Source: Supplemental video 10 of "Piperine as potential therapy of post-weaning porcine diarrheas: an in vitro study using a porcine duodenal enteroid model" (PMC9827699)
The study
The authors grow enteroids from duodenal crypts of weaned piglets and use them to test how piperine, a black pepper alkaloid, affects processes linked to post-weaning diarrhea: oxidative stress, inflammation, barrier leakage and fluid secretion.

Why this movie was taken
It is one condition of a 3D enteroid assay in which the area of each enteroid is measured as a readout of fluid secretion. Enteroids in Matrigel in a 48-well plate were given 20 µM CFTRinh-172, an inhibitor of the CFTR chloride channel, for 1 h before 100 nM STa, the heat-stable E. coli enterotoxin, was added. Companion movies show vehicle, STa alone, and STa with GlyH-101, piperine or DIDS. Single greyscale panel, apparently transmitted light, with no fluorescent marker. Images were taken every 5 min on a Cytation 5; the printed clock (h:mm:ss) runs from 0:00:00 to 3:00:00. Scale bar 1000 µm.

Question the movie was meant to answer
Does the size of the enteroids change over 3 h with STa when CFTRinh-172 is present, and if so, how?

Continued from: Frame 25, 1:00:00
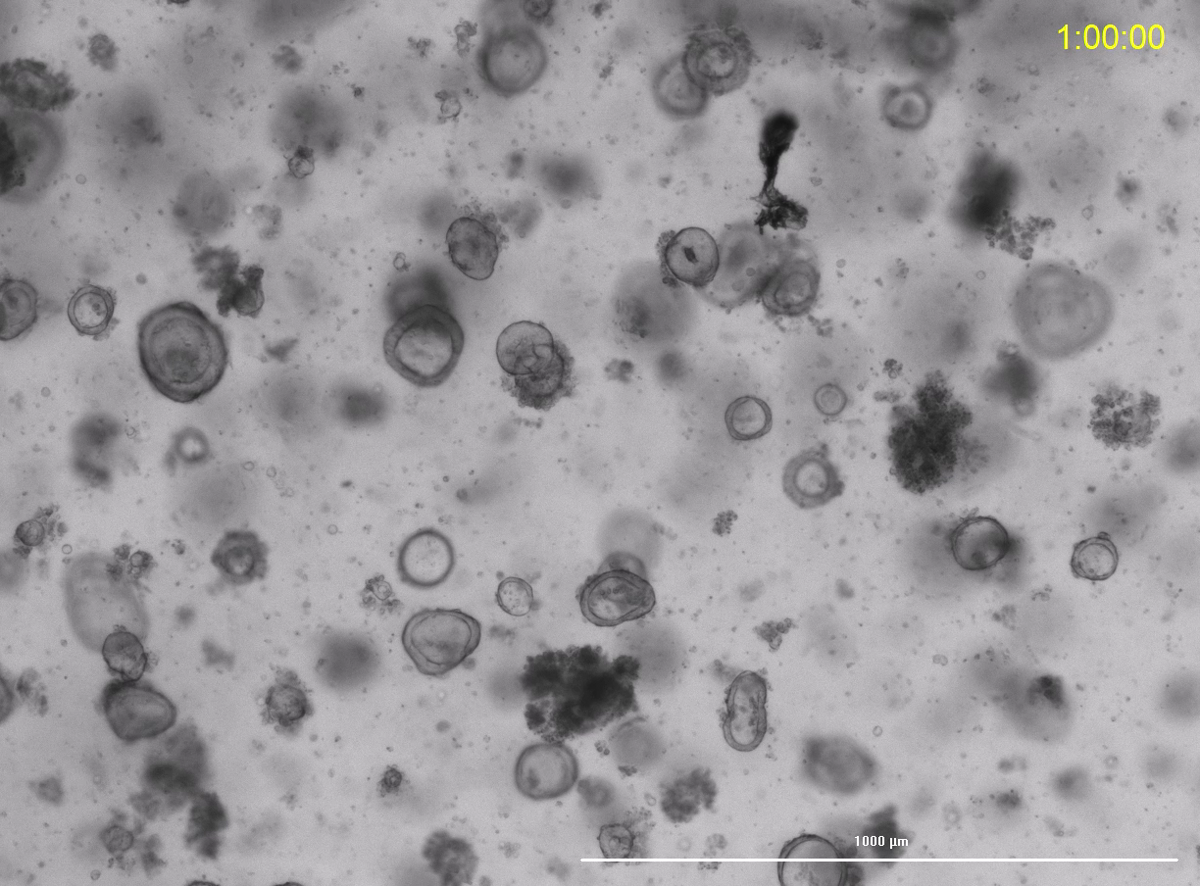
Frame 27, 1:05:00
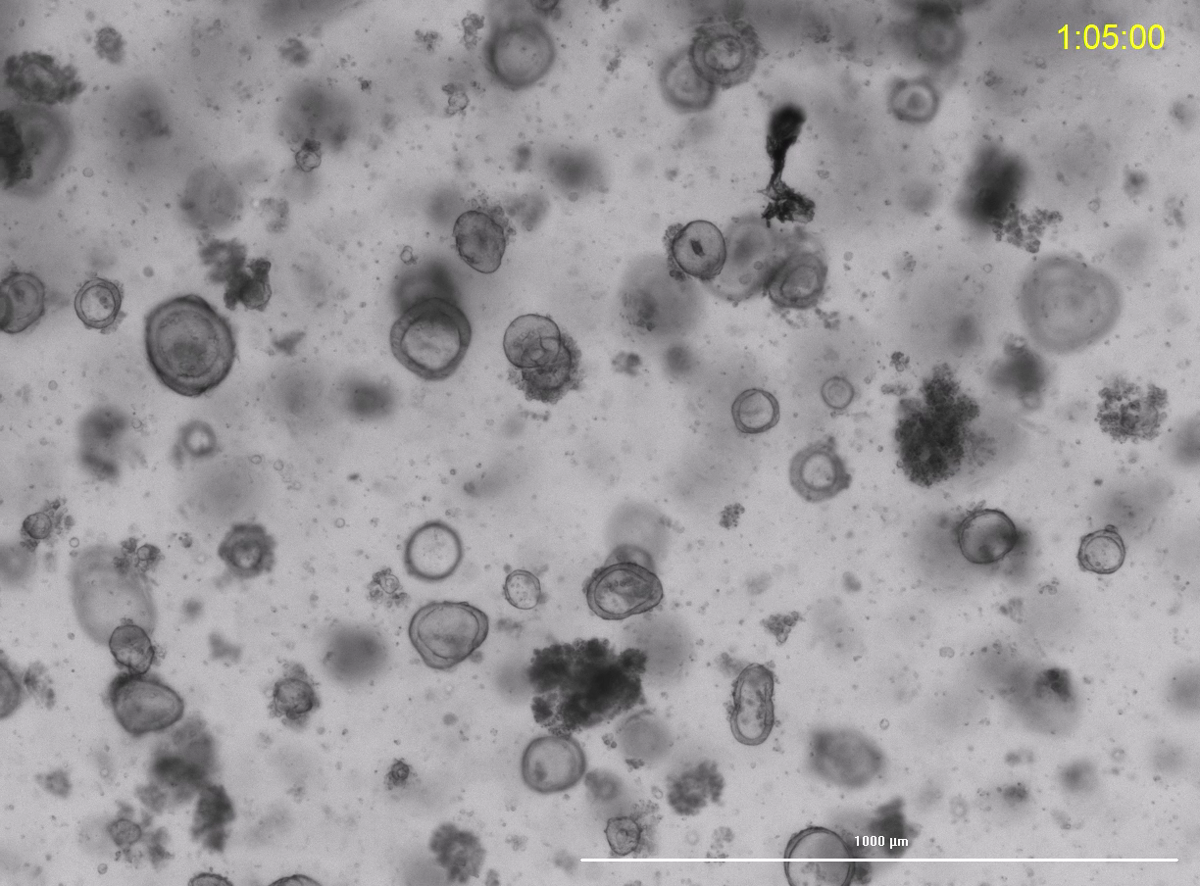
The enteroids keep gaining a little fluid between 1:00 and 1:05. Most of the well-outlined cysts, including the thin-walled ring-shaped cyst, the small sphere with a clear lumen and the thick-walled oval cyst, widen by about 1%. That is close to the limit in any one cyst, but it runs the same way across nearly the whole culture, while the cyst with the dark core stays the same. The whole culture, ragged clumps included, shifts together by roughly 15 µm, so the epithelium is not moving on its own.

A 1% wider sphere holds about 3% more total volume, so secretion still slightly exceeds absorption an hour into the toxin exposure. A pace this slow is easily hidden in single cysts, yet an exact balance would scatter around zero instead of leaning one way. No lumen collapses, so there is still no sign of a major leak.

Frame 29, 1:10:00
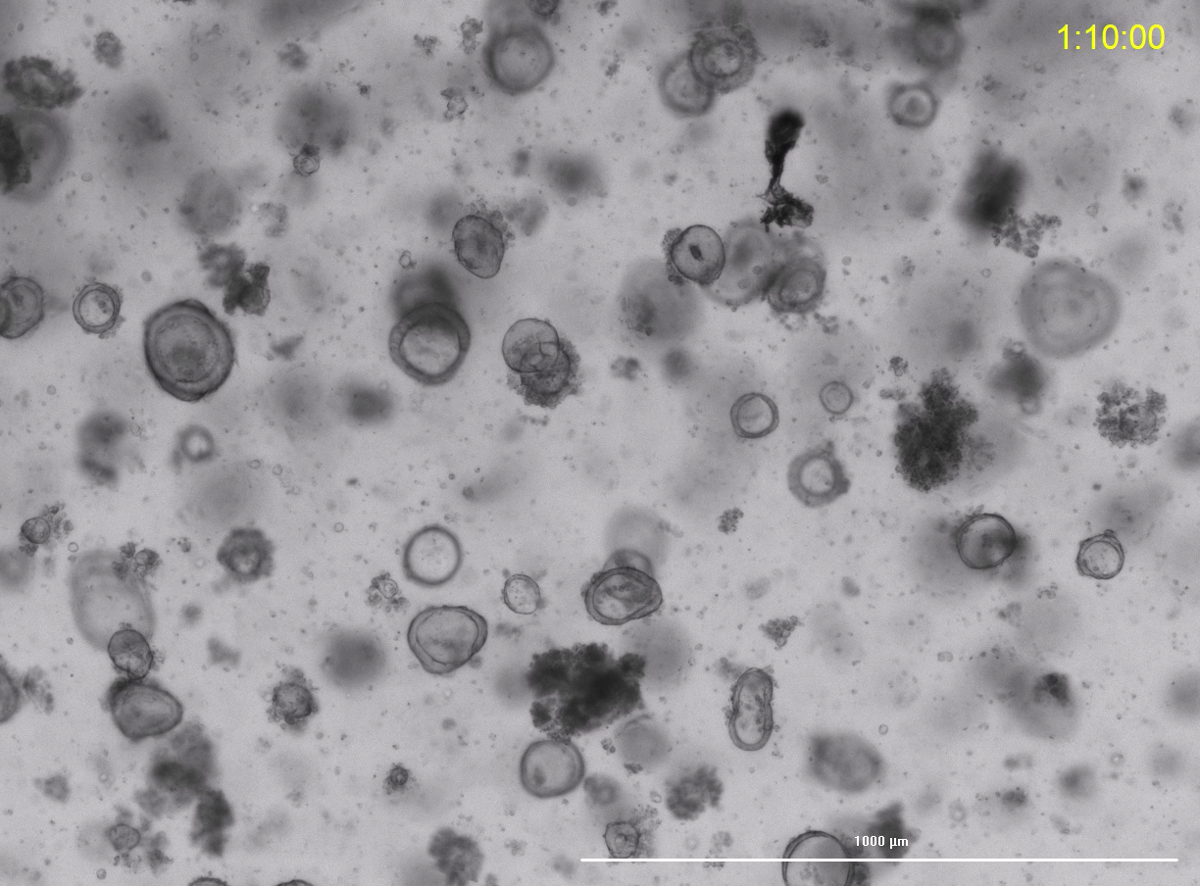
The enteroids go on filling slowly between 1:05 and 1:10. The thin-walled ring-shaped cyst widens by about 2%, the small sphere, the thick-walled oval's neighbour and several others by about 1%, and the thick-walled oval cyst by less. The cyst with the dark core does not widen. The ragged clumps and cysts shift together by roughly 10 µm, so this is gel or stage drift.

The same small gain repeated across many cysts points to continuing secretion more than to a balance with absorption. Chloride is probably still leaving through residual CFTR or another exit. The epithelium shows neither rapid ballooning nor collapse. Slow filling by itself is not evidence that CFTRinh-172 is restraining these enteroids, because those in the companion STa-alone well have filled no faster by this time; the wells contain different enteroids, so this comparison is only a rough guide.

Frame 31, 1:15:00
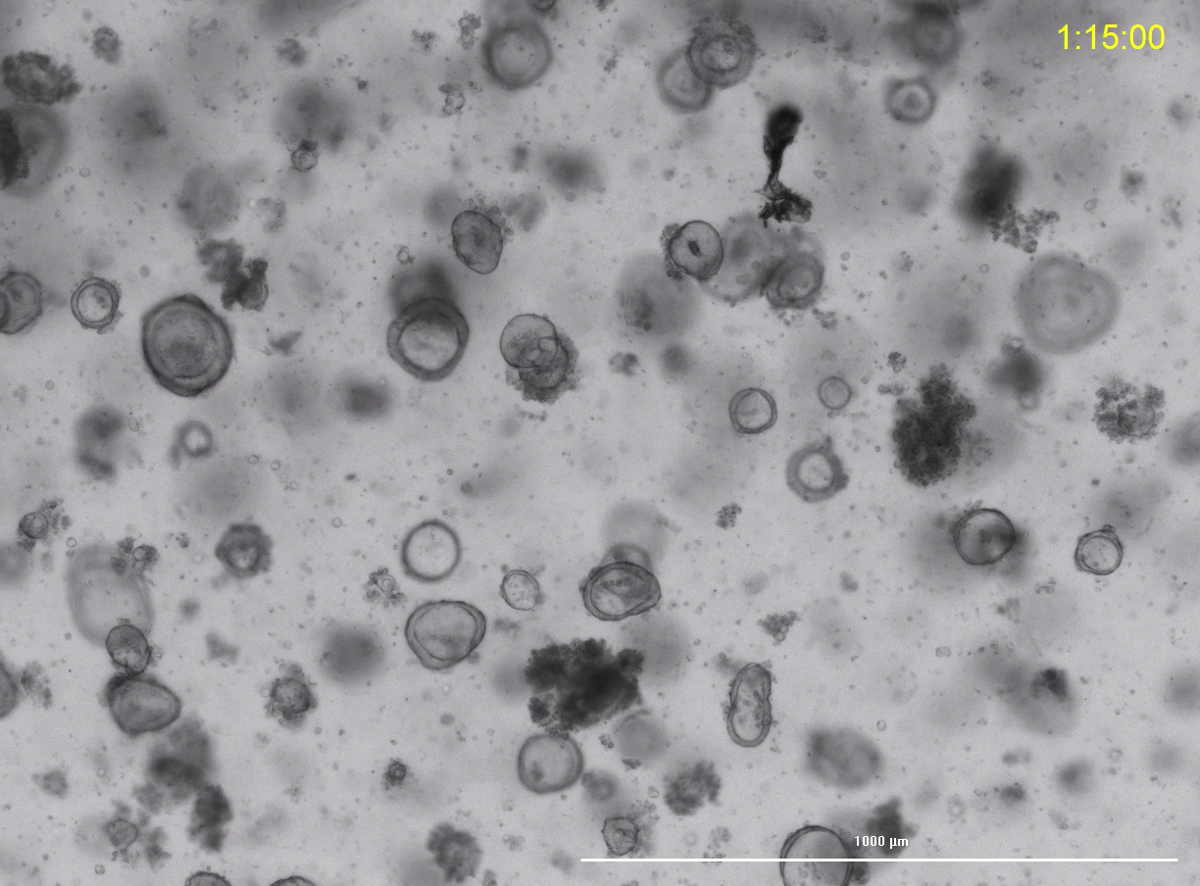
The enteroids continue to take in fluid slowly between 1:10 and 1:15. The thin-walled ring-shaped cyst, the cyst over the dark, blurred enteroid and the one beside the large dark clump widen by about 2%, and the small sphere with a clear lumen by about 1%. Its smaller neighbour, the nearby thick-walled cyst and the large out-of-focus cyst show no clear change. The ragged clumps move with the cysts by nearly 10 µm, so the shift is gel or stage drift.

Most of the culture still leans toward gain, so the enteroids secrete slightly more than they absorb, probably through residual CFTR or another chloride exit, or because sodium uptake is reduced. The larger gains again fall in thin-walled cysts, which would fit differences in wall compliance or toxin responsiveness. No in-focus lumen collapses, so the epithelium still holds its fluid.

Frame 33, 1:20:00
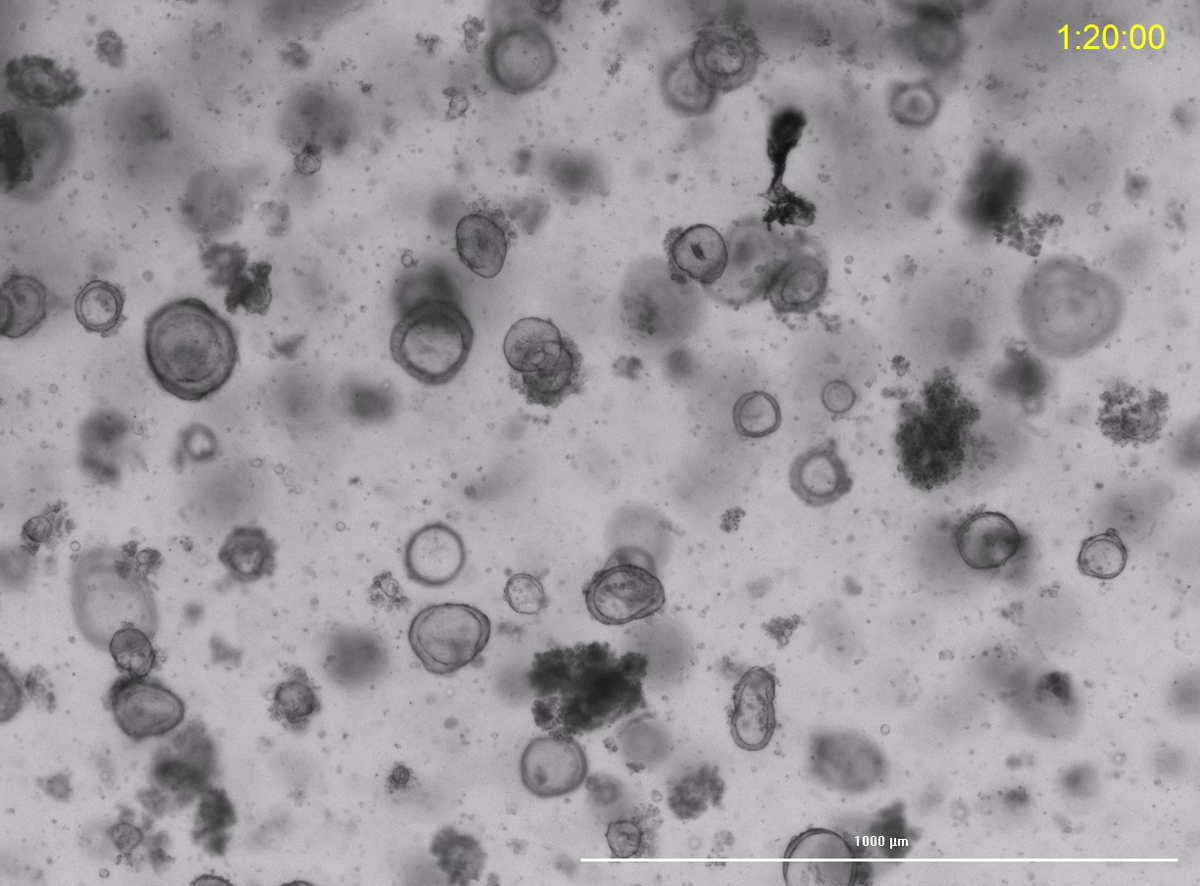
The enteroids still gain fluid between 1:15 and 1:20, at much the same slow pace. The thin-walled ring-shaped cyst, the cyst over the dark, blurred enteroid and several small cysts widen by nearly 2%, and the irregular thin-walled cyst by about 1%; the thick-walled oval cyst and the small sphere with a clear lumen gain less than 1%. The cyst with the dark core shows no gain. The thick-walled cyst near the small sphere has a marginally crisper lumen inside an almost unchanged outer rim, which could be focus alone. Cysts and ragged clumps again shift together by several micrometres, as the gel or stage drifts.

Fluid entry therefore continues to exceed loss across most of the culture, although each step is close to what can be resolved in a single cyst. The epithelium stays sealed, with no lumen collapsing.

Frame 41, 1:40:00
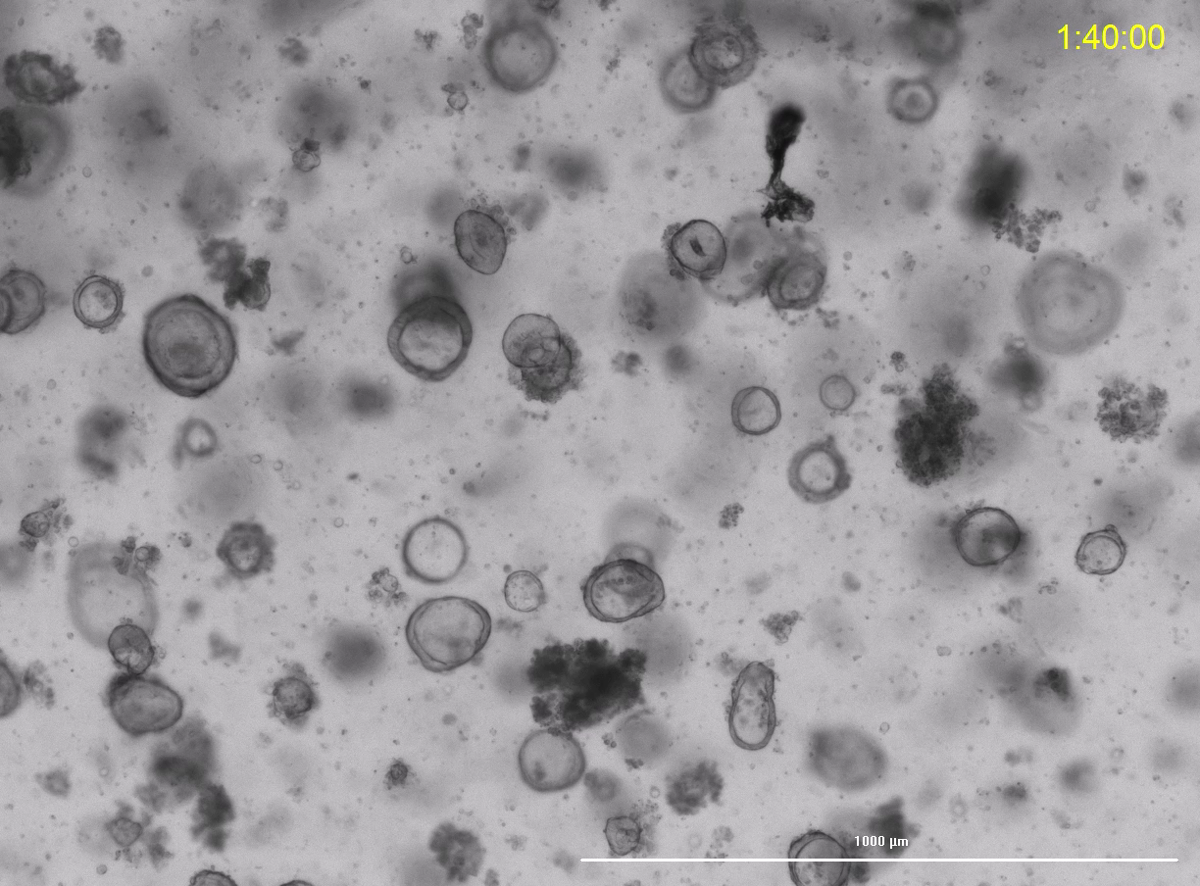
Most enteroids are still slowly taking up fluid. Over 20 min the thin-walled ring-shaped cyst widens by about 7%, the smaller neighbour of the small sphere by a similar amount, the irregular thin-walled cyst just below the ring by 5 to 6%, and the small sphere with a clear lumen by about 4%. The ragged clumps keep their size. The ring-shaped cyst fills at about the same pace as around 1:00, so its net fluid entry is not visibly weakening. The thick-walled oval cyst and the cyst with the dark core gain only about 1%.

One large cyst cut off by the field edge goes the other way. It expands until 1:25, then begins to shrink at 1:30 and is roughly a sixth to a fifth narrower by 1:40, with its wall thickening as the lumen falls back. It has probably lost lumenal fluid through a local breach, although its lower part is out of view. Sudden bursting of strongly swollen porcine enteroids has been described in other work (PMC8235647). The other enteroids stay sealed, so this is not a general barrier failure.

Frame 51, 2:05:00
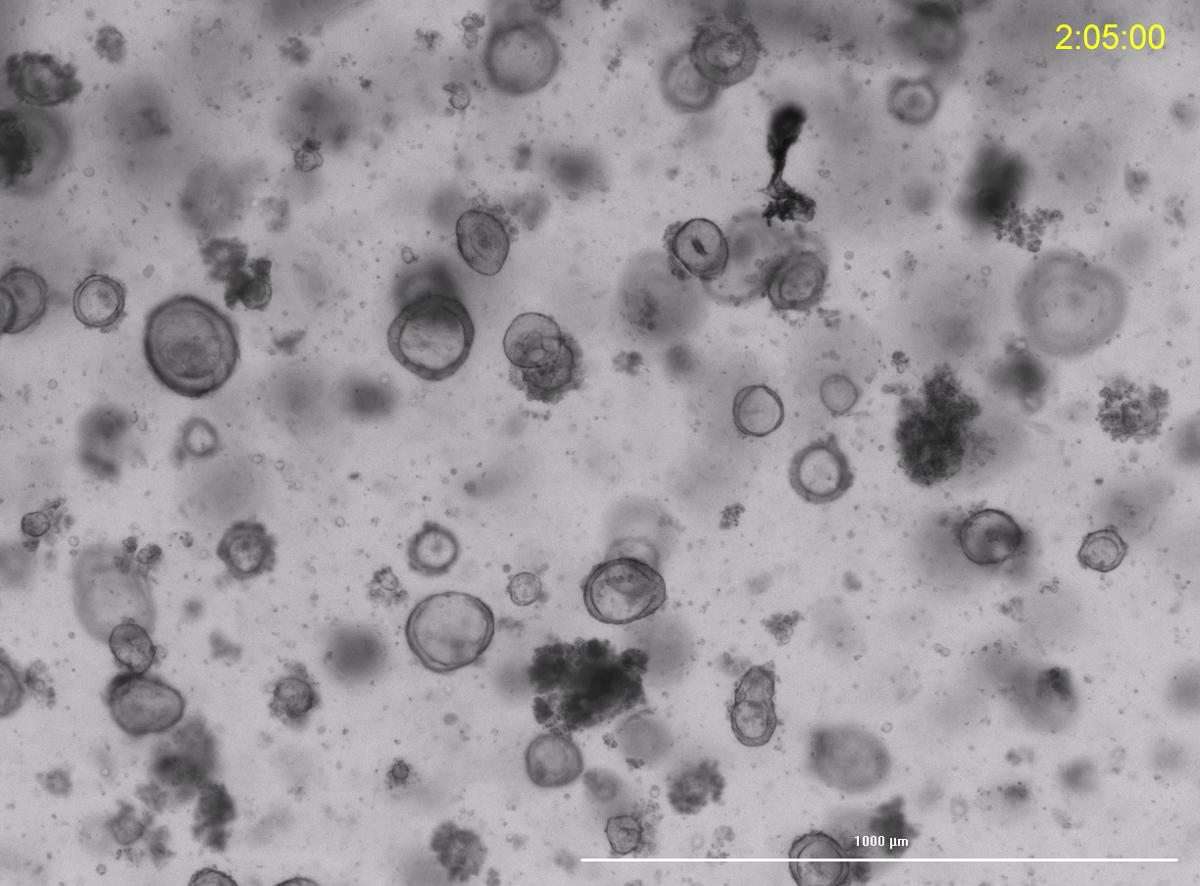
Several of the enteroids that had been filling now lose lumenal fluid abruptly, one after another, while others keep slowly gaining it. The small ring-walled cyst narrows by about 12% at 1:45, and the cyst over the dark, blurred enteroid by about 7% up to 1:50. The thin-walled ring-shaped cyst reaches its greatest width at 1:50, loses 17% of it by 1:55 and about a quarter by 2:00, which is roughly 60% of its total volume if spherical. Its wall thickens as the lumen shrinks, as expected when a stretched epithelium recoils around less fluid. By 2:05 it is already marginally wider again. A small speckled cyst near it shrinks by about a sixth, mostly at 2:00. Between 2:00 and 2:05 the elongated cyst with debris pinches in and shortens, and a thin-walled cyst beside the large dark clump shrinks by about 16%.

Loss this sudden, in single cysts at different times, fits a local breach and pressure release better than ion absorption, although no hole is visible. It also strengthens the leak reading of the shrunken cyst at 1:40. Continued filling probably strained these walls, but weakened junctions or cell death could contribute.

The irregular thin-walled cyst below the ring still widens by about 6%, and the thick-walled oval barely changes, so net entry under CFTRinh-172 persists in sealed enteroids. Because collapse subtracts area, mean enteroid area would now understate secretion.

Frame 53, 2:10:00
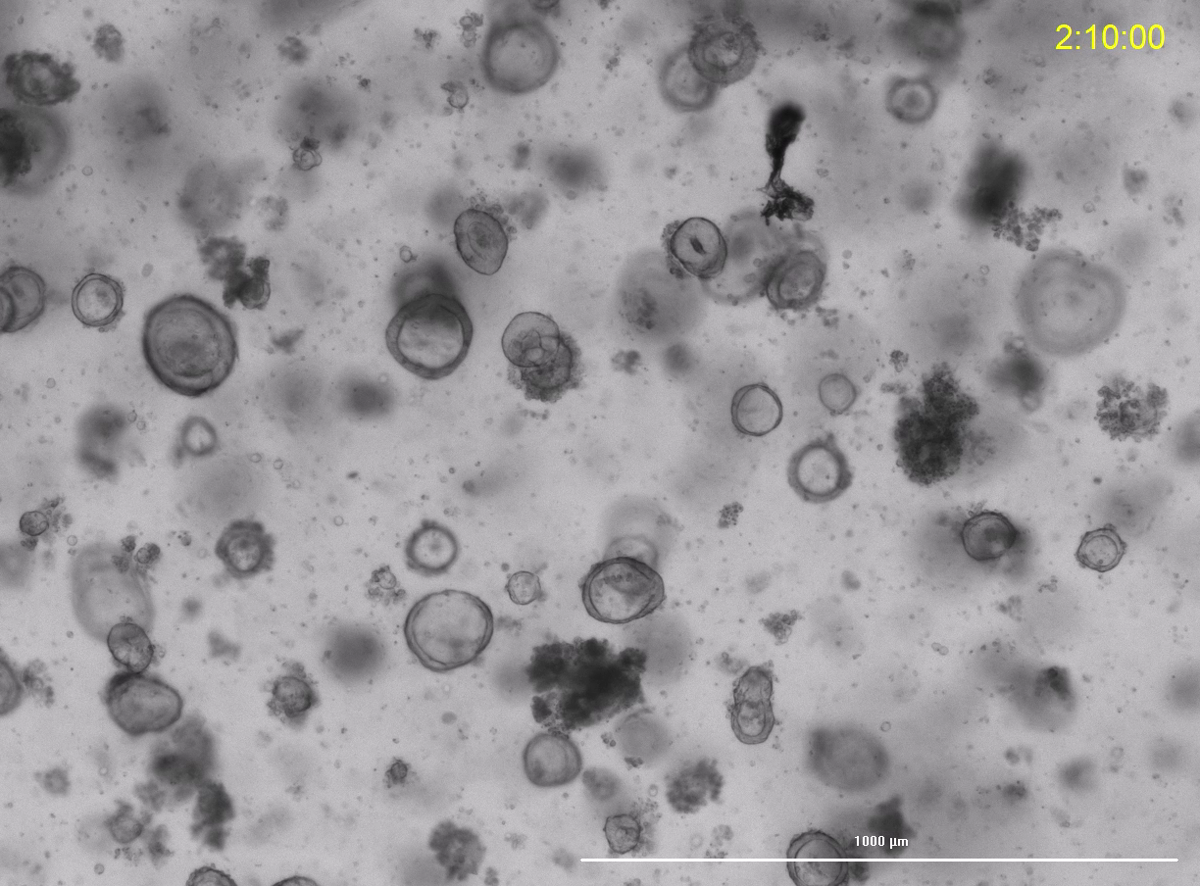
Another bout of fluid loss hits the thin-walled cyst lying over a dark, blurred enteroid, and the elongated cyst with debris continues to deflate. The first shrinks by roughly a tenth in diameter within 5 min, and its rim becomes thicker and less smooth. If it is roughly spherical, that is about 30% of its total volume, far faster than the slow filling seen earlier. In the elongated cyst, the lower half now narrows slightly and its wall thickens, so the loss that began in the upper half has probably spread through a connected lumen.

Thickening as the lumen shrinks fits a stretched epithelium recoiling as fluid escapes. A local leak remains more likely than absorption, because neighbouring cysts do not shrink, but no breach is visible.

The thin-walled ring-shaped cyst and the small ring-walled cyst, both recently deflated, instead widen by about 2%, so they are probably sealed again and filling. The thick-walled oval cyst, its neighbour and most other enteroids show no resolvable change. Barrier loss is therefore confined to individual enteroids.

